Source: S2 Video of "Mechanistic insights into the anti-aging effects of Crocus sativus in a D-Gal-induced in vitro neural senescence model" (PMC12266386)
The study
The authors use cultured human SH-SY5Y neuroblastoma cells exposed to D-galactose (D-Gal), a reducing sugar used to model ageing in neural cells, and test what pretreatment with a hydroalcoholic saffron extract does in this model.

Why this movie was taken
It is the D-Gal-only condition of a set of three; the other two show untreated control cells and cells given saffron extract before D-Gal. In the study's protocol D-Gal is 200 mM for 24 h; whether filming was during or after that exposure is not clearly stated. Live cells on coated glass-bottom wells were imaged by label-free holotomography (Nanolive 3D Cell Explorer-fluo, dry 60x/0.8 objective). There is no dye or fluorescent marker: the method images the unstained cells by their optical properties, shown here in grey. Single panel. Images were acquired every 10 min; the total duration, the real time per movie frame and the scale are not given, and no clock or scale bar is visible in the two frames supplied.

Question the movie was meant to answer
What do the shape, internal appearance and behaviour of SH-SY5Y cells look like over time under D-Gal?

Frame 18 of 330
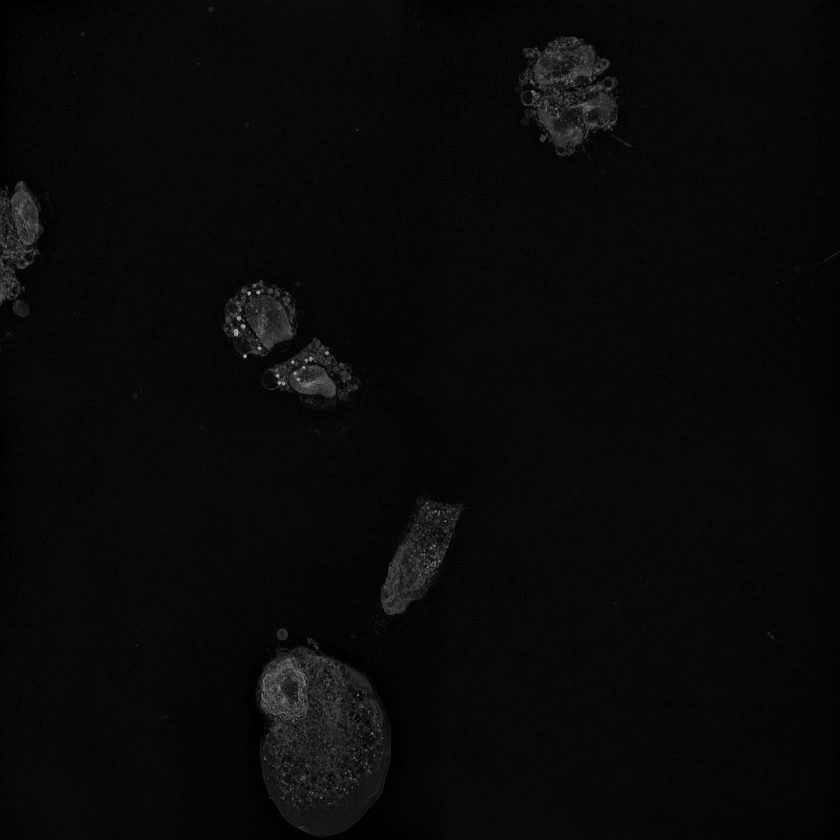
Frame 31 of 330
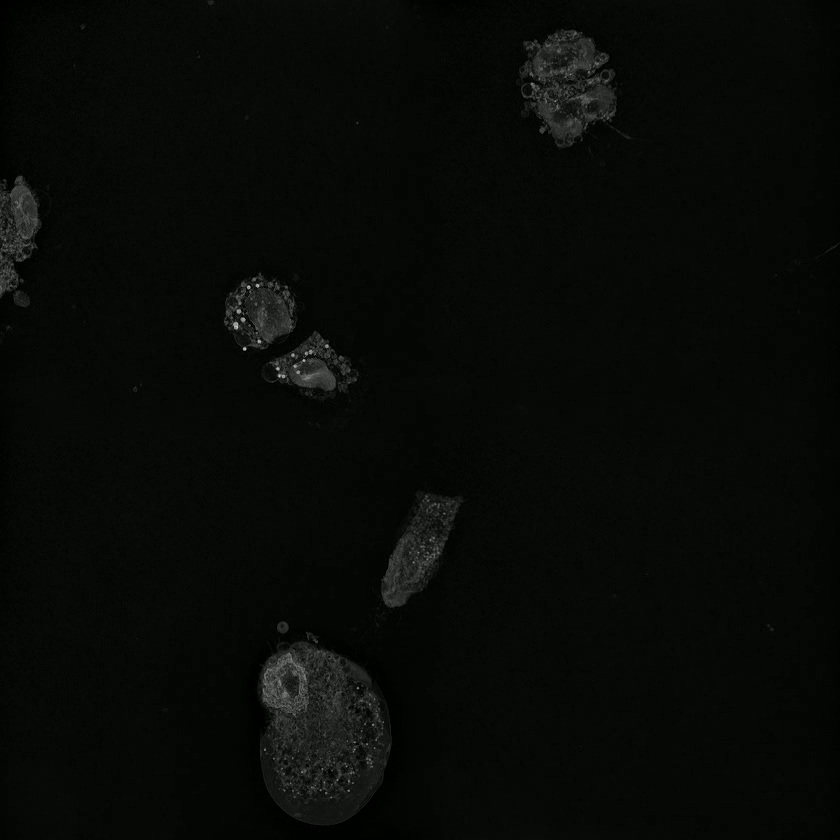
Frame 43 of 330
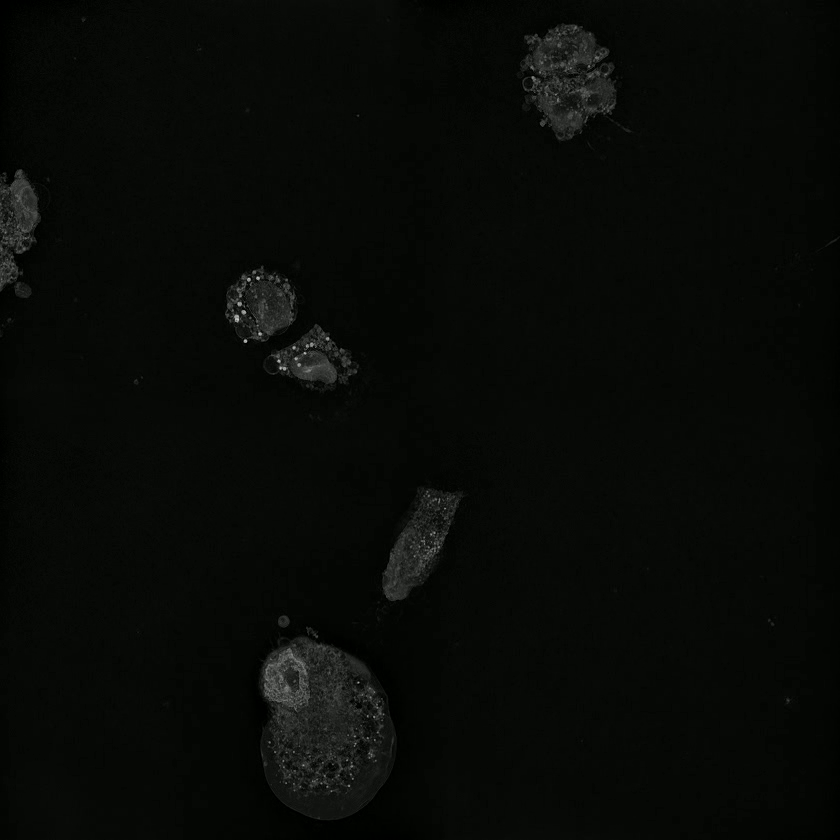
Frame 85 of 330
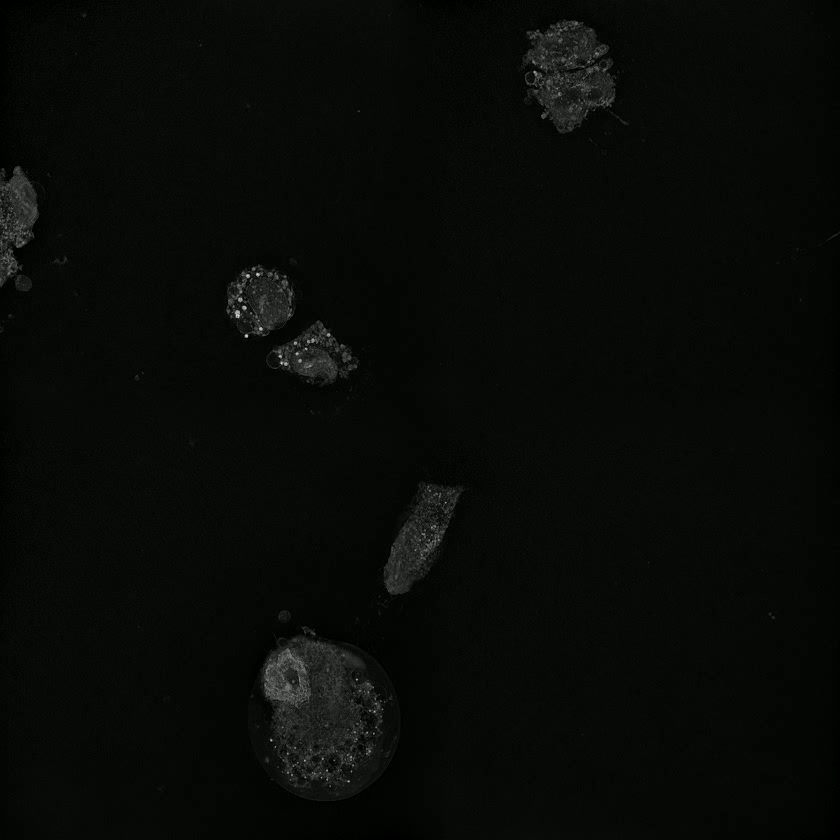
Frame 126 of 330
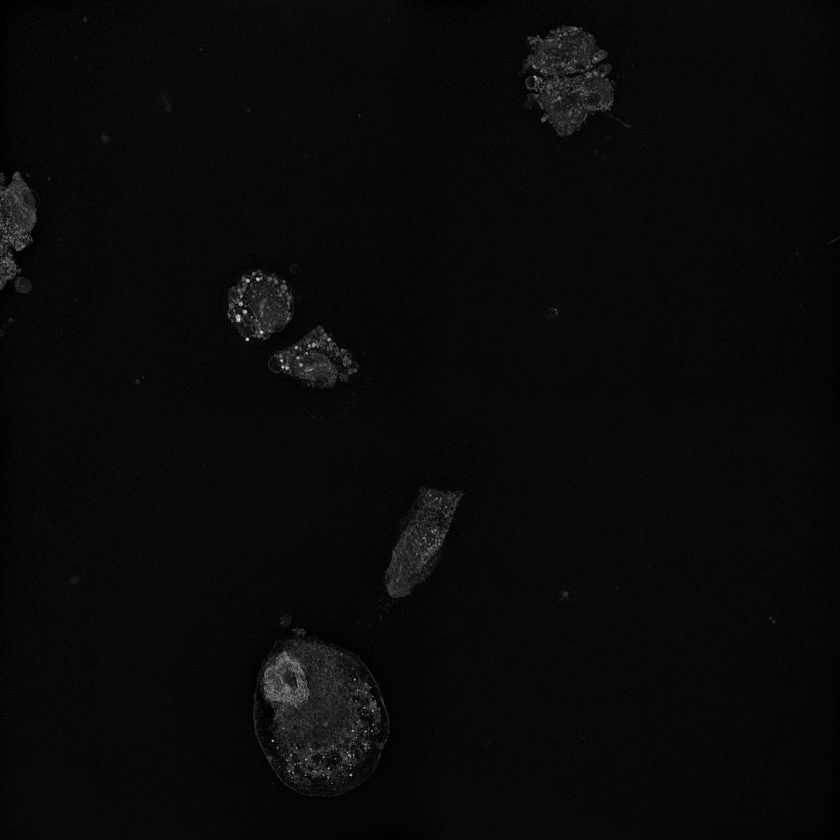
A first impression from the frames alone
One cell goes through a staged sequence: vacuolation, near-circular envelope lifting off, emptying to a thin rim, then collapse. Seen: low-density spaces open in the lower and outer cytoplasm (18-43), a clear border widens into an almost circular envelope (47-94), and a sharp thin rim around a nearly empty margin then appears and draws in (104-126). Inference: vacuole swelling precedes loss of cortex attachment by hours, and the shrinking envelope gets emptier rather than denser, which fits permeabilisation and solute leakage better than regulated volume recovery. The other cells look inert from the start, so this may be the one cell whose death was caught on film. A slow vacuolar, oncosis-like course would be unexpected for a model described as ageing or senescence. The cell's focus changes near the collapse, so the emptying is less certain than the shape change.

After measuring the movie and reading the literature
One sugar-stressed nerve-like cell balloons, empties, deflates
In the D-galactose movie, one cell of six objects in view develops holes, rounds into a pale balloon over several hours, loses the remaining signal from its clear margin within about an hour and then deflates to a thin-rimmed remnant, which looks more like death by membrane leakage than ageing.

What cannot be tested comes first: the files hold one uncalibrated display plane or projection, no death dye, no volume and no sugar control. Leakage, swelling in volume and cause are therefore inferences, and they concern one cell of six objects in one movie of three.

The sequence itself is there. The large cell starts lobed, with a granular body and a smooth clear margin. Holes open in the body over roughly the first 40 frames, plain to the eye, although only the stricter of two cut-offs measures a clear rise. The outline then rounds: radii of 70, 86 and 61 px become 76, 75 and 76 by frame 81, with area up 11% and then down. On the right and left the margin pales from 18-20 grey levels above background to under 5 by frame 88, so most of the emptying precedes the collapse and reads as dilution. The lower side does not show this cleanly.

Between frames 98 and 113 the remaining margin signal goes to background on two of three sides and a bright rim appears on the same two. Internal texture is reshuffled (correlations 0.05-0.28) while the neighbour's left part in the same quarter stays at 0.72 or above and the pair at 0.95 or above. Against a simple leak, area rises 14% at frame 104, the cell is blurred at 102 and sharper afterwards, the nucleus keeps its signal, and neighbours sharpen slightly at 107-109, within their earlier range. A change in this cell's height or focus probably contributes to the rim. It does not explain the long paling before or the collapse after, with a 2.5 h time constant to about half the area and no recovery.

Lytic, oncosis-type death is the best reading, at about 0.70. Focus change alone and secondary necrosis are the main rivals. No named death programme is supported. Sampled frames of the control and saffron movies show no similar cell (0 of 2 movies), which cannot give a frequency. The other D-Gal objects look dead or inert from the start, with two nuclei fading.

The paper reports vacuole accumulation, a falling dry-mass curve and more dye-positive dead cells, but I did not find this sequence or lytic death in the parts read. Low density, swelling and rupture are already described label-free in prostate cells (PMC6994697), and swelling-triggered permeabilisation in fibroblasts (PMC10657445). What remains new is one example under D-Gal. It suggests, but does not show, that part of the lost dry mass could be death rather than senescence. Propidium iodide, an equimolar glucose or mannitol arm, and the raw 3D stacks would decide it.

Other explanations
(a) Focus, height or optical-section change makes the rim and the step. FOR: blur at f102, then large-cell sharpness 146 (f100) to 207 (f112); area jumps up on refocus; neighbours also sharpen at f107-109 (elongated 103 to 124, pair 326 to 380), so my first statement that sharpness did not shift together was too strong. AGAINST: neighbours stay within their own range (pair already 360-363 at f88-93, 328 again at f118; elongated 119 at f93); their texture stays correlated through f98-107; margin paling began about 60 frames earlier and collapse continues about 100 frames later. Likely contributes to the sharp rim; as the whole explanation 0.12. 
(b) Regulated volume recovery: against, no recovery, margin empties. 0.03. 
(c) Secondary necrosis after apoptosis: the paper reports CHOP up; no shrinking, blebbing or fragmentation filmed in this cell, but its history before frame 1 is unknown. 0.12. 
(d) Cause: imaging damage. S1 and S3, stated to be imaged under the same conditions, stay motile; still possible in stressed cells. 
(e) Cause: osmotic load of 200 mM sugar rather than 'ageing'. Untested; initial swelling is not what hypertonic medium predicts. 
(f) Subtype: paraptosis or methuosis. Vacuole order fits loosely; no markers. Cannot tell.

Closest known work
Nearest: PMC6994697 (opened): label-free phase imaging of prostate lines; lytic death shows low cell density, large blebs and swelling, then membrane rupture and steep mass loss while adherent. Same: order and adherence. Differs: cells, drugs, many cells with caspase and propidium iodide signals. Left as new: one SH-SY5Y cell under D-Gal, with holes first and hours of margin paling. 
PMC10657445 (opened): swelling triggers NINJ1-dependent permeabilisation in several necroses; fibroblasts, genetic tools. 
PMC9047449 (opened): phase dynamics of necrosis with swelling. 
PMC11174527 (opened): holographic tomography of autophagy, apoptosis and ferroptosis; no lytic time course in passages read. 
PMC10689074 (opened): 200 mM D-Gal in SH-SY5Y lowers viability and neurite length, with a 200 mM glucose group; no swelling or vacuoles in passages read. 
PMC3513597, PMC11322923 (abstracts only): oncosis as ion influx, swelling, blebbing, rupture.

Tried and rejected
Threshold segmentation lost the pale margin at frames 75-101 and gave a false dip; replaced by polar profiles. The f283 left radius (80 px) is an error, probably passing debris, and was left out of the fit. Drift is real (tens of px) and corrected. Duplicate frames (correlation 1.0) not used as data. Dry-mass loss at the event not accepted: the fixed-mask fall (about 5-10%) is within the noise and grey levels are uncalibrated. My earlier wording that neighbours' sharpness does not change is withdrawn. The vacuole measure is cut-off dependent.

